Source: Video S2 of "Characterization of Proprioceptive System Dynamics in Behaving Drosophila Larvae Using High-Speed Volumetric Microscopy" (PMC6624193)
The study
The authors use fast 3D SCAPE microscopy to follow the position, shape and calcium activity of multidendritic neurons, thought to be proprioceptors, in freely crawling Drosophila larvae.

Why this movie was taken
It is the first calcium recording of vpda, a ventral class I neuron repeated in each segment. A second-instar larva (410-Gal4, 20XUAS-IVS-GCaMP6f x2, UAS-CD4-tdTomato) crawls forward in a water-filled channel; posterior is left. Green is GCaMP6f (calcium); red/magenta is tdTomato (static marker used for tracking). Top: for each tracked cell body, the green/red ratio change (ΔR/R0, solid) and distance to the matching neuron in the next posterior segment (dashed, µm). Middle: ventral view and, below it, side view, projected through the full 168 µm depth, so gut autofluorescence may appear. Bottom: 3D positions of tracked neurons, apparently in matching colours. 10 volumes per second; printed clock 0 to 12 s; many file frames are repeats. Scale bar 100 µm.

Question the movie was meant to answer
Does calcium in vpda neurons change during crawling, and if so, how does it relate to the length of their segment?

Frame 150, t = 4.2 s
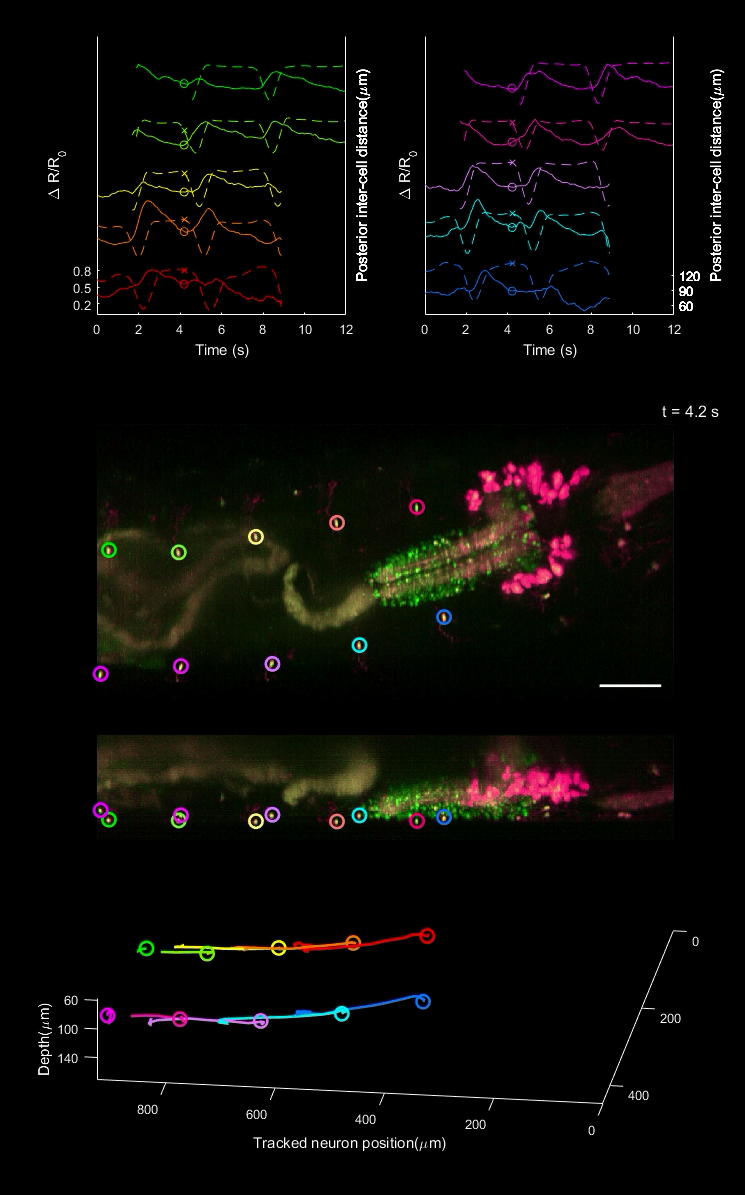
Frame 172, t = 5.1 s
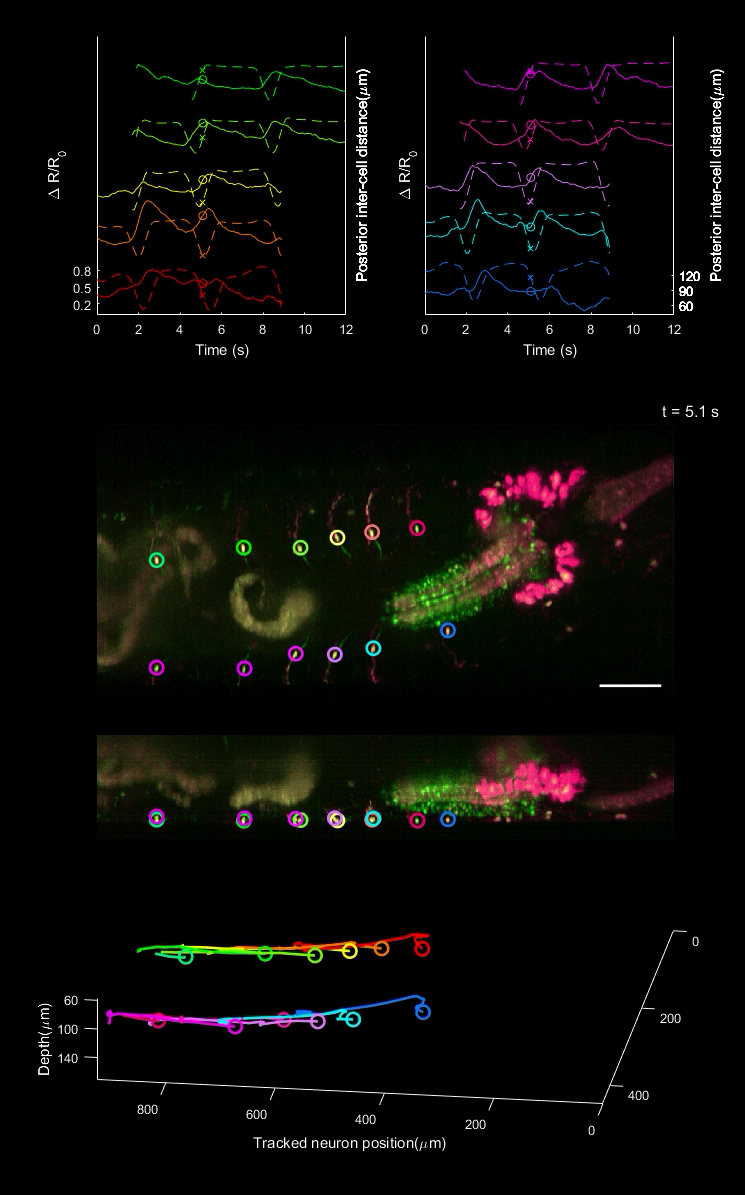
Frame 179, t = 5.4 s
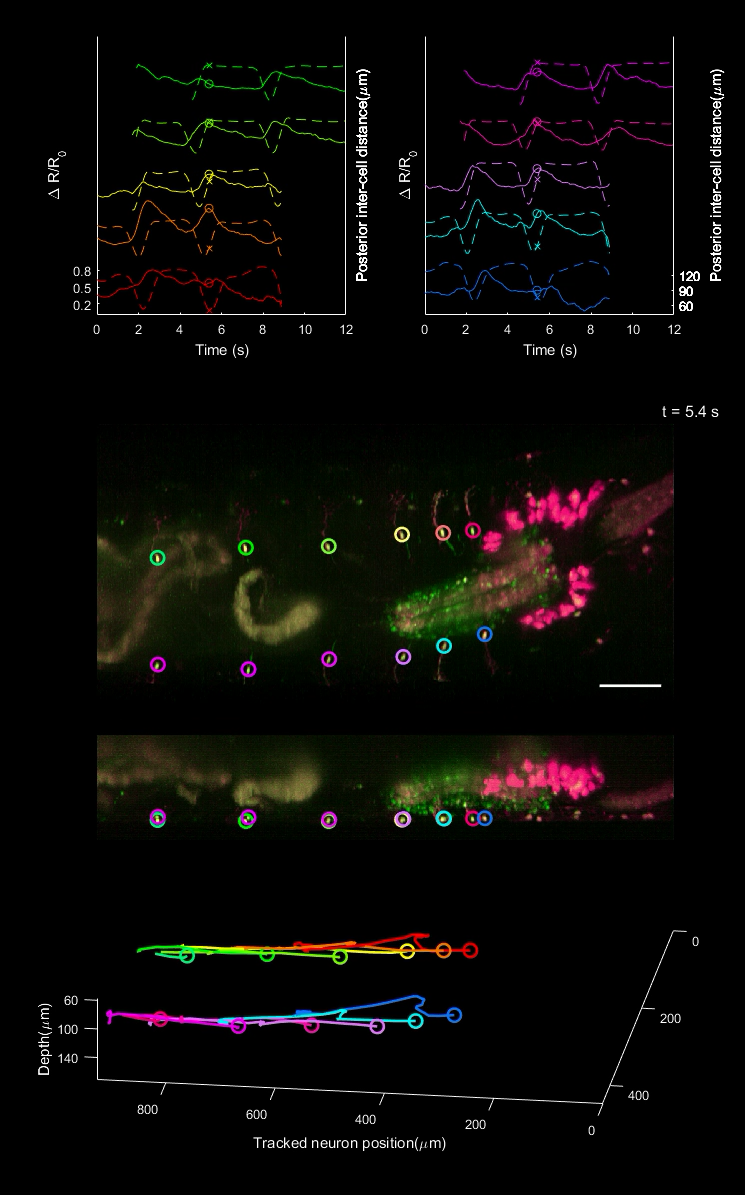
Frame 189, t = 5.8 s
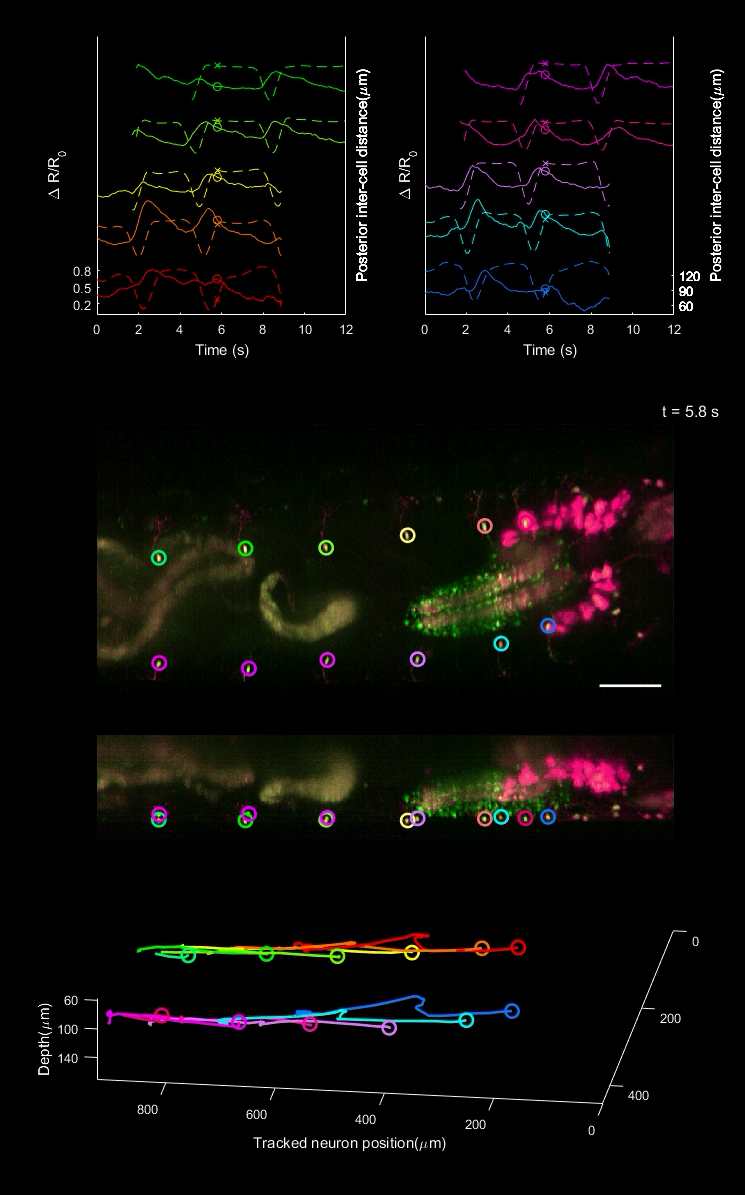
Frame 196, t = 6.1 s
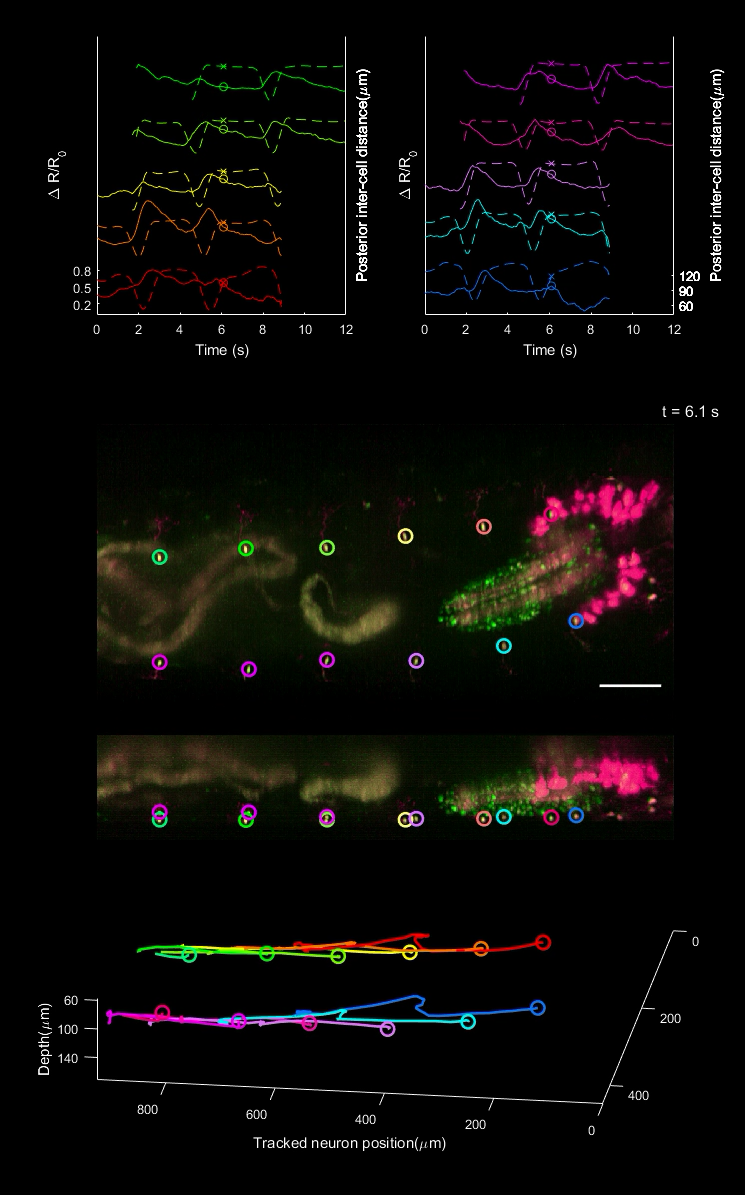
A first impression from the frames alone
Nerve cord neuropil seems to brighten in GCaMP6f once per stride, starting at its tail end as the wave enters the tracked segments. Seen: at about 4.4-4.7 s and again at about 8.2-8.5 s, bright GCaMP6f bars appear along the tracts in the rear of the cord. They are weak or absent in the pauses (about 6.1-7.5 s and 10-11 s), when the same tracts look dominated by tdTomato. The rear cord also looks GCaMP6f-rich at about 1.3-2.0 s. At 8.2, 8.5 and 8.8 s the bright stretch may extend headward, but the sampling is too coarse to be sure. The notes used the cord only as a moving landmark. Known: somatosensory axons enter the cord segmentally, and locomotor circuits in the cord carry tail-to-head activity waves. Inference: the signal could be vpda terminals releasing onto the circuit, or off-target central neurons labelled by the driver. If central, sensory and central activity could be compared in the same crawling animal, which bears on the motor-linked alternative. Caveats: the gut abuts the cord tail at these moments, and cord depth or tilt could change brightness in a projection.

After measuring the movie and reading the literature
Nerve cord calcium waves accompany each crawling stride
In one crawling fly larva, a wave of calcium signal swept from tail to head along the nerve cord in each of three strides, an effect the authors themselves mention in one sentence and which is known from other studies.

A fly larva crawls by a wave of muscle contraction from tail to head. This movie was made to read calcium in vpda sensory neurons of the body wall, but the same driver also labels the ventral nerve cord. The first reader noticed the cord seeming to brighten once per stride.

Two limits come first. Which cells carry the signal could not be tested here: there is no axon cut, sparse driver, GFP-cord control or raw volume. And it rests on one larva and three strides; none of five other movies allows a test. Video S3, same genotype, loses the cord's red signal in contraction and shows no readable wave.

The observation itself holds in 3 of 3 strides. With the cord registered on its red marker and the display scaling undone, the green/red ratio at 64-76 px rises about three- to fourfold near 1.5, 4.7 and 8.4 s. Green there rises x3.7-5.5, red x1.0-1.2. Across five bins and three strides green rises more than red in 15 of 15 cases. Peaks then come later toward the head, at a descriptive 80-87 µm/s.

Some results go against a simple reading. Red drops to x0.61-0.87 in 5 of 6 headward bin-events, so part of the ratio rise there is red loss. The caudalmost bin gains green in only 1 of 3 strides. Including caudal bins removes the linear spread (r 0.22, 0.20, -0.24), so the speed fit is post hoc. The ratio correlates with cord angle, speed and registration score, as any stride-locked signal would, so some tilt effect remains possible. Gut light is unlikely: its ratio stays 0.85 +/- 0.03.

Central neurons are the likelier source. Their cell bodies fill the cord cortex, and in the second stride the cord signal peaks with contraction, before the vpda bodies (by eye). But a test for waves in those central bodies was inconsistent, nearly absent on one side in stride 3, and neuromeres were not matched to segments. Sensory terminals therefore stay a serious rival.

It is not new. The paper's Discussion says waves of activity in central neurons of the cord can be observed, though Fig. 2 plots only vpda, and the supplement text describes no cord trace. Similar waves are known in the isolated cord (PMC4637366) and have been measured in freely crawling larvae with two-colour correction (PMC10303936; PMC12214772). What is left is a set of numbers for one recording.

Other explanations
(1) Sensory (vpda and other md) terminals are the main source, about 22%. For: axons brighten (Fig. 2C'), terminals lie in neuropil, and the cortical-soma test was inconsistent. Against: neuropil peaks no later than contraction while vpda somata peak later; but soma and terminal kinetics can differ and segments were not matched. (2) Movement, tilt or depth, about 6%. For: mean ratio correlates with cord angle -0.52, registration score -0.68, speed -0.48; red falls to x0.61-0.87 in the headward bins. Against: green rises x3.7-5.5 with red x1.0-1.2 at 64-76 px, and green exceeds red in 15 of 15. (3) Gut light or display, about 2%. For: the gut abuts the tip then. Against: gut ratio 0.85 is well below the 3-4 in neuropil; repeats removed and scaling undone.

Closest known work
Nearest: PMC6624193 (opened, source): states these waves qualitatively; does not quantify. PMC12214772 (passages opened, 2025): two-colour volumetric imaging of cord interneuron processes (R36G02, A27h) in freely crawling larvae, posterior-anterior waves with forward strides, no pattern in red; differs in driver and in having many strides. PMC10303936 (passages opened, 2023): three A27h neurons active in tail-to-head sequence over 26 cycles in one crawling larva. PMC4637366 (passages opened, 2015): same waves in isolated CNS, about 10 times slower. PMC4918770 (not opened, abstract only): whole isolated CNS imaging. Left as new: only the numbers for this recording.

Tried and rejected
Two automatic cord-finders failed on gut or marker rings, replaced by red-template registration. Speed fit including caudal bins: no correlation; the fit in a check drops them after that result, so it is post hoc, although the peak-time order in a check was obtained before. Cortical-soma test: inconsistent, weak in stride 3, no ordered peaks. Video S3 kymograph: uninformative, green in several bins fell at contraction.

